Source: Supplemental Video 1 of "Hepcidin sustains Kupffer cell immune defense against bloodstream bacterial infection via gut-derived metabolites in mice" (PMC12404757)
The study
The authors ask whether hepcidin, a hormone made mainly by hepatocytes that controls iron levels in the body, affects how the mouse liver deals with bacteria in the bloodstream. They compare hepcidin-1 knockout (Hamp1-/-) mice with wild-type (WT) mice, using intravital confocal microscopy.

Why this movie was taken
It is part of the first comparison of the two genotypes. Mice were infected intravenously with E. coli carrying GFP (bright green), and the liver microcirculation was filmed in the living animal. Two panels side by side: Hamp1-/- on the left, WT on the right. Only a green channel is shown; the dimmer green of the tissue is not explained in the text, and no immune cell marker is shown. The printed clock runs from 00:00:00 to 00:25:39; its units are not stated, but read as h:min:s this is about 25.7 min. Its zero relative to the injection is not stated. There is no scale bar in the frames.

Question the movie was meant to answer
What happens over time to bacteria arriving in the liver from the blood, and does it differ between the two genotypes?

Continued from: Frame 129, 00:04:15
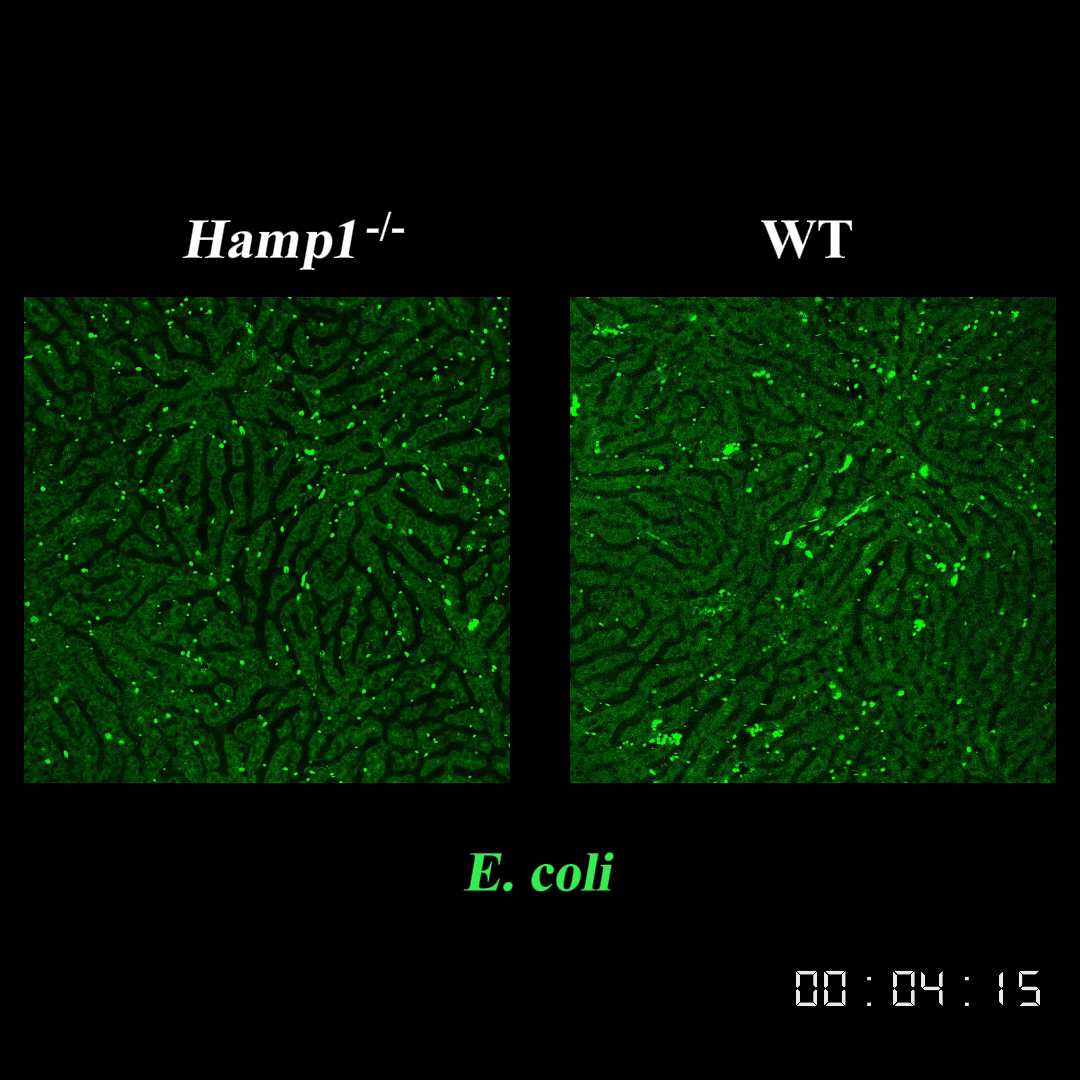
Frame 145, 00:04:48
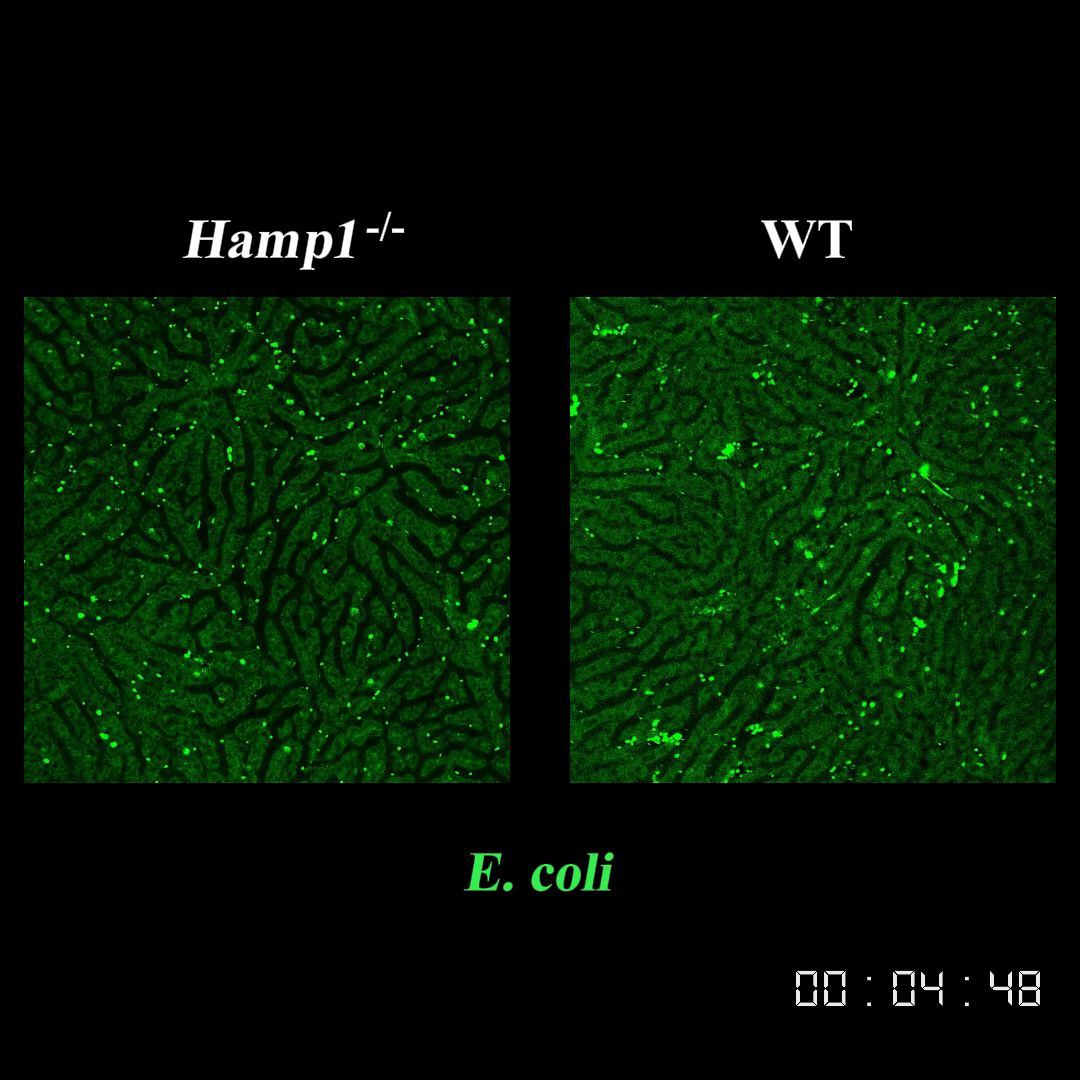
The WT liver holds bacteria at established sites while others keep passing. The long bodies that appeared near mid-field at 255 s are gone by 264 s, confirming transit, but a small body beside them stays to 288 s, so a passing load may leave some bacteria behind. Separate WT groups keep their places, and the right-hand one gains slightly in bulk. A new streak beside the held body near the converging channels at 288 s shows that blood still moves past it, consistent with firm binding, probably by Kupffer cells.

One mid-field WT spot turns dim and hazy from 264 to 288 s. GFP loss during killing is possible, but a slight focus shift is equally plausible.

In the Hamp1-/- liver, the compact right-edge group and a small lower-left cluster persist, and the site beside the convergence stops only brief visitors. Elsewhere capture goes on quietly, one bacterium at a time: about 110 bodies now hold still across the field, against about 40 at 31 s, though nearly 200 still move. The WT has about 150 fixed and 90 moving, and its fixed bodies are larger, so the contrast lies in both the share held and the size of what is held.

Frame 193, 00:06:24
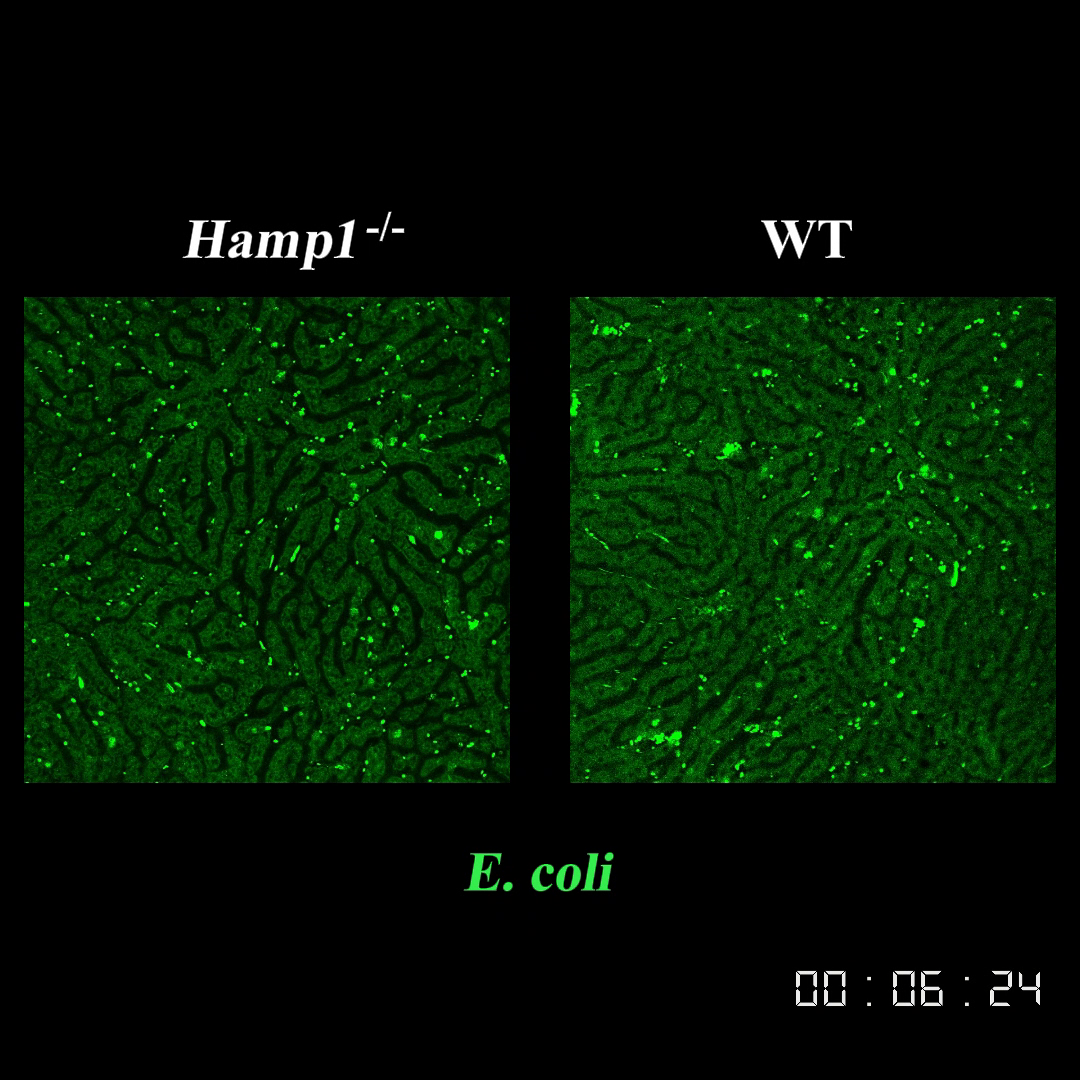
The WT liver is still building its E. coli deposits, while the Hamp1-/- liver shows renewed but less stable stopping. In the WT, the upper-left, mid-left, converging-channel and lower-left groups all persist from 288 to 384 s, probably bound by Kupffer cells, and the upper-left, mid-left and lower-left ones each gain about a fifth in area. Streaks along neighbouring sinusoids come and go, so blood still brings bacteria past them. The right-hand group changes shape without a clear gain, so arrivals and losses may balance there while other sites still have room.

In the Hamp1-/- liver, bacteria collect again beside the convergence: a bright body there at 303 s weakens, brightens again by 351 to 367 s, and is looser by 384 s. Repeated stopping with partial release suggests weak attachment or brief slowing of flow. The right-edge group remains, but a lower-left streak at 351 s is gone by 367 s. Large bodies new at 384 s are undecided. Many small bacteria remain dispersed, and neither liver shows clear killing.

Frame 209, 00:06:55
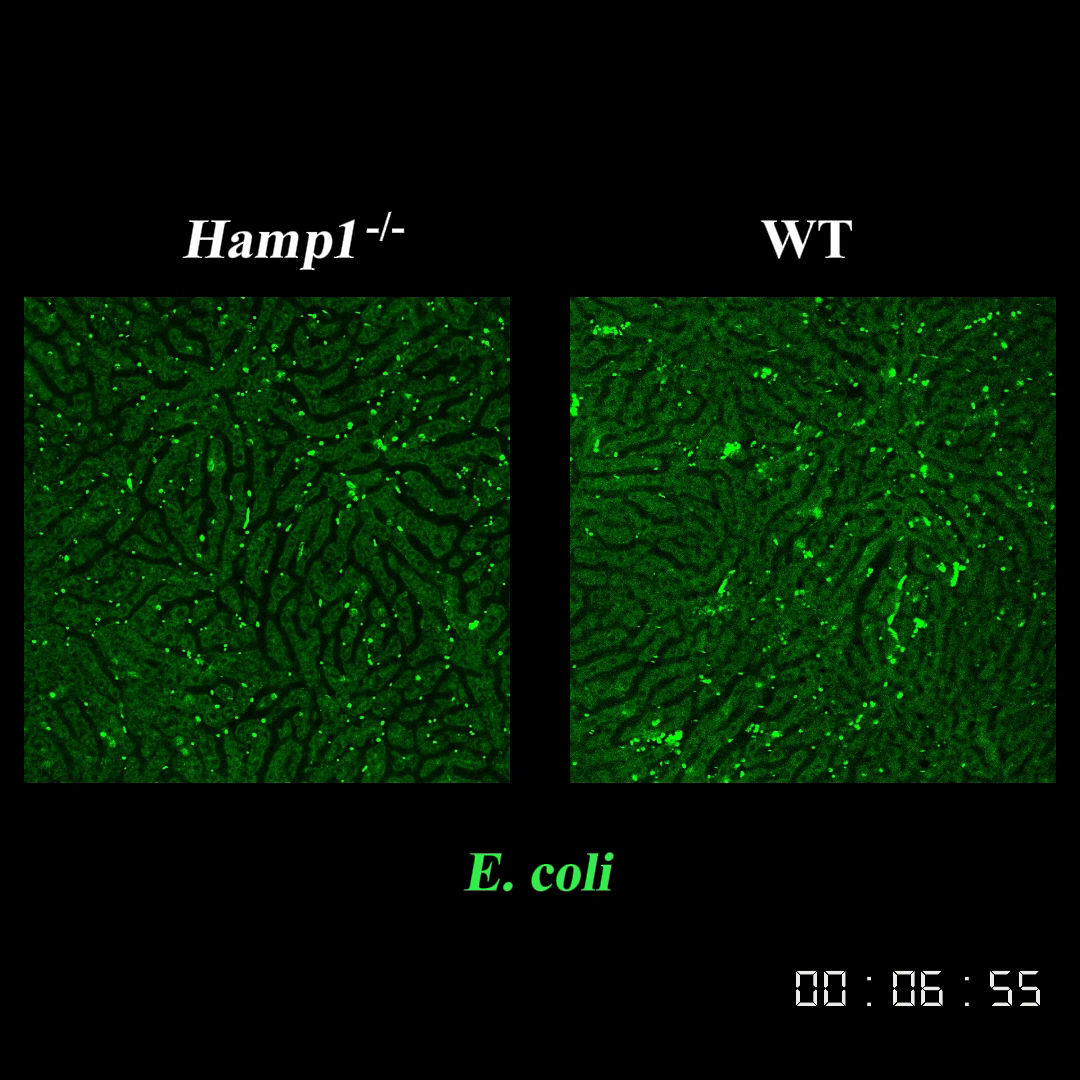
The WT liver keeps its established E. coli deposits while blood carries fresh loads past them, and the Hamp1-/- liver again stops a few bacteria at a site it has used before. In the WT, the upper-left, mid-left, converging-channel and lower-left groups stay put from 384 to 415 s, as expected if Kupffer cells bind them firmly. The right-hand group also remains but is reshaped, perhaps by exchange with passing bacteria. A long chain along a sinusoid beside it is new at 415 s; it is too sudden for growth, and whether it is held is undecided.

In the Hamp1-/- liver, the large bodies left undecided at 384 s were mostly in transit, since the most prominent are gone by 391 s. Just beside the convergence, a hazy patch at 408 s becomes a bright small cluster by 415 s, through renewed arrest or a shift into focus. The right-edge and small lower-left groups persist, so retention is still sparse rather than absent. Neither liver shows clear killing.

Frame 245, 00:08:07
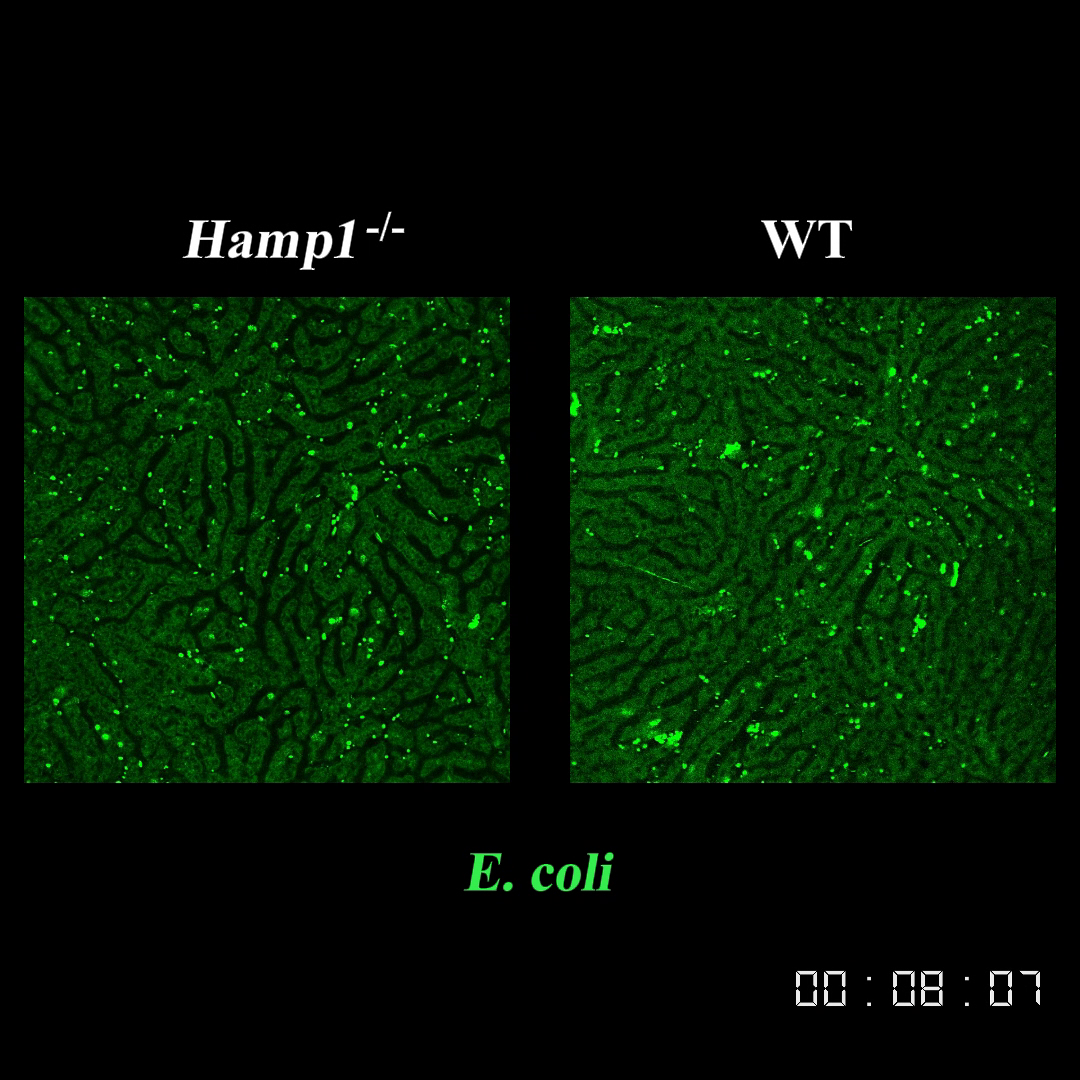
The Hamp1-/- liver again stops E. coli beside the convergence but does not keep the full load. The small cluster seen at 415 s grows by 427 s and peaks at 439 s with a second bright body just along the channel. It shrinks by 451 s, is only scattered spots by 463 s, and has partly re-formed as a loose string by 487 s. Gain and loss within tens of seconds are too fast for growth or digestion, so weak attachment or local slowing of flow is likely, though depth drift may contribute. The small lower-left cluster blurs and then sharpens again, which argues for focus rather than killing there. The right-edge group stays.

In the WT, the long chain left undecided at 415 s is gone by 427 s, so it was in transit. The upper-left, mid-left and right-hand groups hold, and the lower-left one still gains about a tenth, probably on Kupffer cells, but an upper-middle group loosens, so WT retention is not uniformly firm. Moving bodies have thinned since 31 s, from about 115 to 80 in the WT and from about 200 to 175 in the Hamp1-/- field, as expected if capture is draining the blood. Killing remains unproven.

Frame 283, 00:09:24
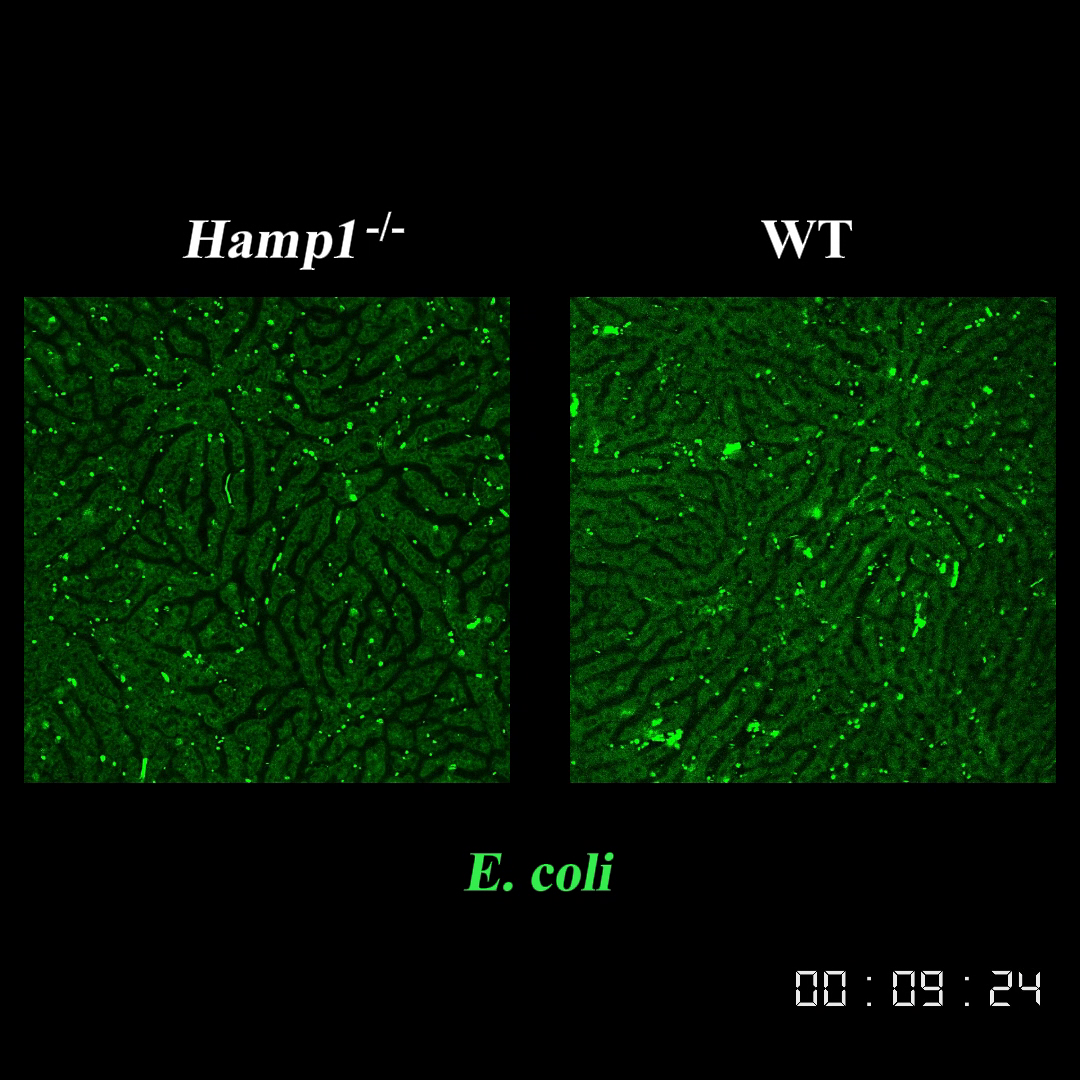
The WT liver keeps its established E. coli deposits while passing bacteria add to or rearrange some of them, and the Hamp1-/- liver again loses most of a temporary load. In the WT, the upper-left, mid-left, lower-left and right-hand groups persist from 487 to 564 s, probably on Kupffer cells. A long streak along right-hand sinusoids, largest at 528 s, is gone by 535 s, so flow continues there. Extra bodies beside the mid-left and right-hand groups at 564 s may be new captures, but they have not yet been shown to stay.

In the Hamp1-/- liver, the string beside the convergence has mostly gone by 499 s. A compact body is evident there at 528 s and a smaller remnant remains at 564 s, as expected if a site binds few bacteria firmly and releases the rest, though focus may contribute. The right-edge group and small lower-left cluster persist. New elongated bodies at 564 s are undecided. Neither liver shows clear killing.

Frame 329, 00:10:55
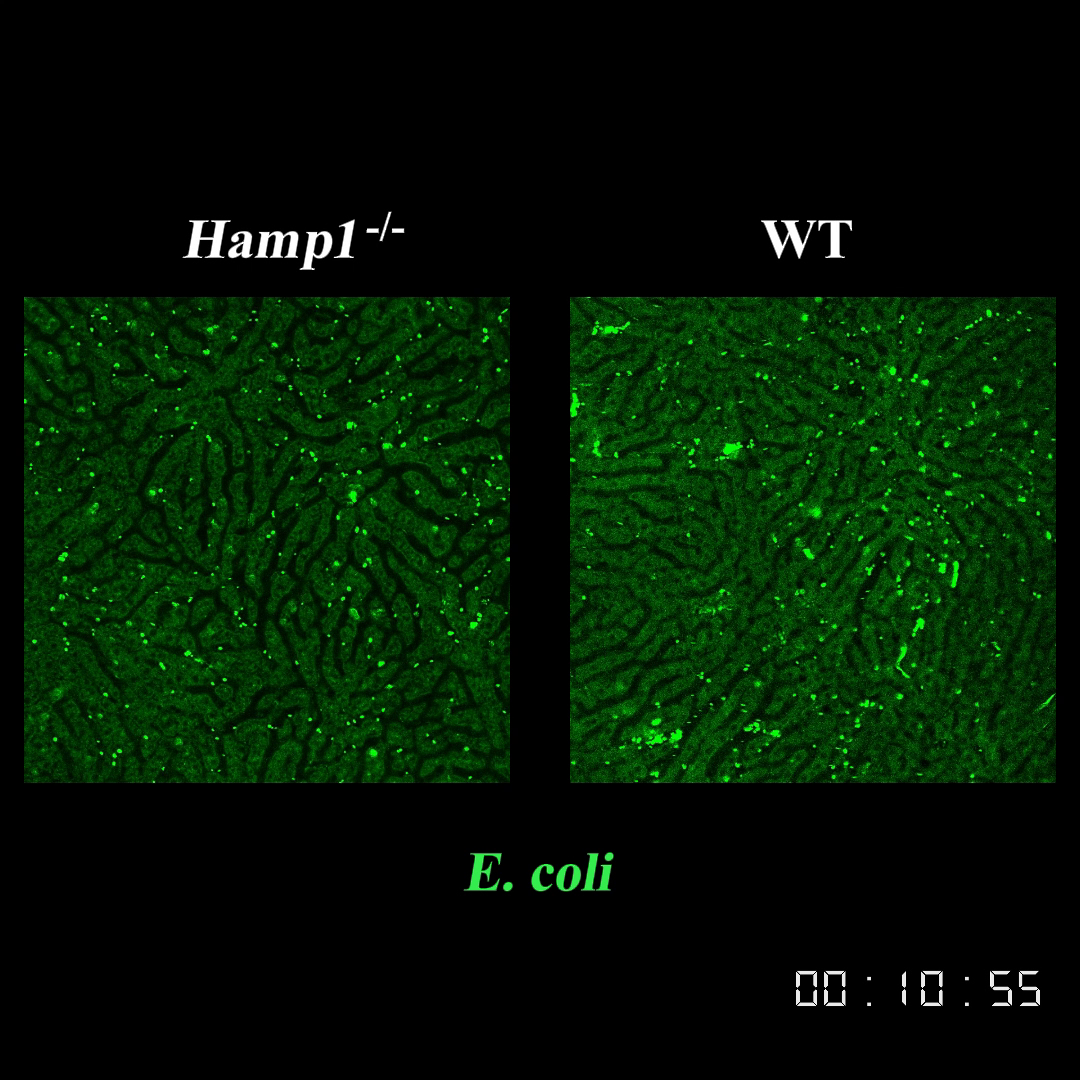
The WT liver holds most of its captured E. coli while selectively keeping new arrivals, and the Hamp1-/- liver goes on stopping small loads that it only partly retains. In the WT, the upper-left, mid-left, lower-left and right-hand deposits persist from 564 to 655 s, probably bound by Kupffer cells. Of the extra bodies left undecided at 564 s, a compact one beside the right-hand group remains, but most of the row beside the mid-left group is gone. Long bodies near the right-hand group at 607 s have left by 624 s, so flow continues; a curved streak below it at 655 s is undecided.

In the Hamp1-/- liver, the elongated bodies from 564 s are gone by 579 s, confirming transit. The site beside the convergence dims, then brightens again by 655 s, through renewed arrest or focus. The right-edge group is now smaller and looser, after part of it leaves around 588 s, so even this long-lived deposit is losing bacteria. Upstream of the convergence one hepatocyte, recognizable by its dark round nuclei, begins to glow above its neighbours; this is tissue autofluorescence, not captured bacteria. Many small spots persist in both livers, and killing remains unproven.

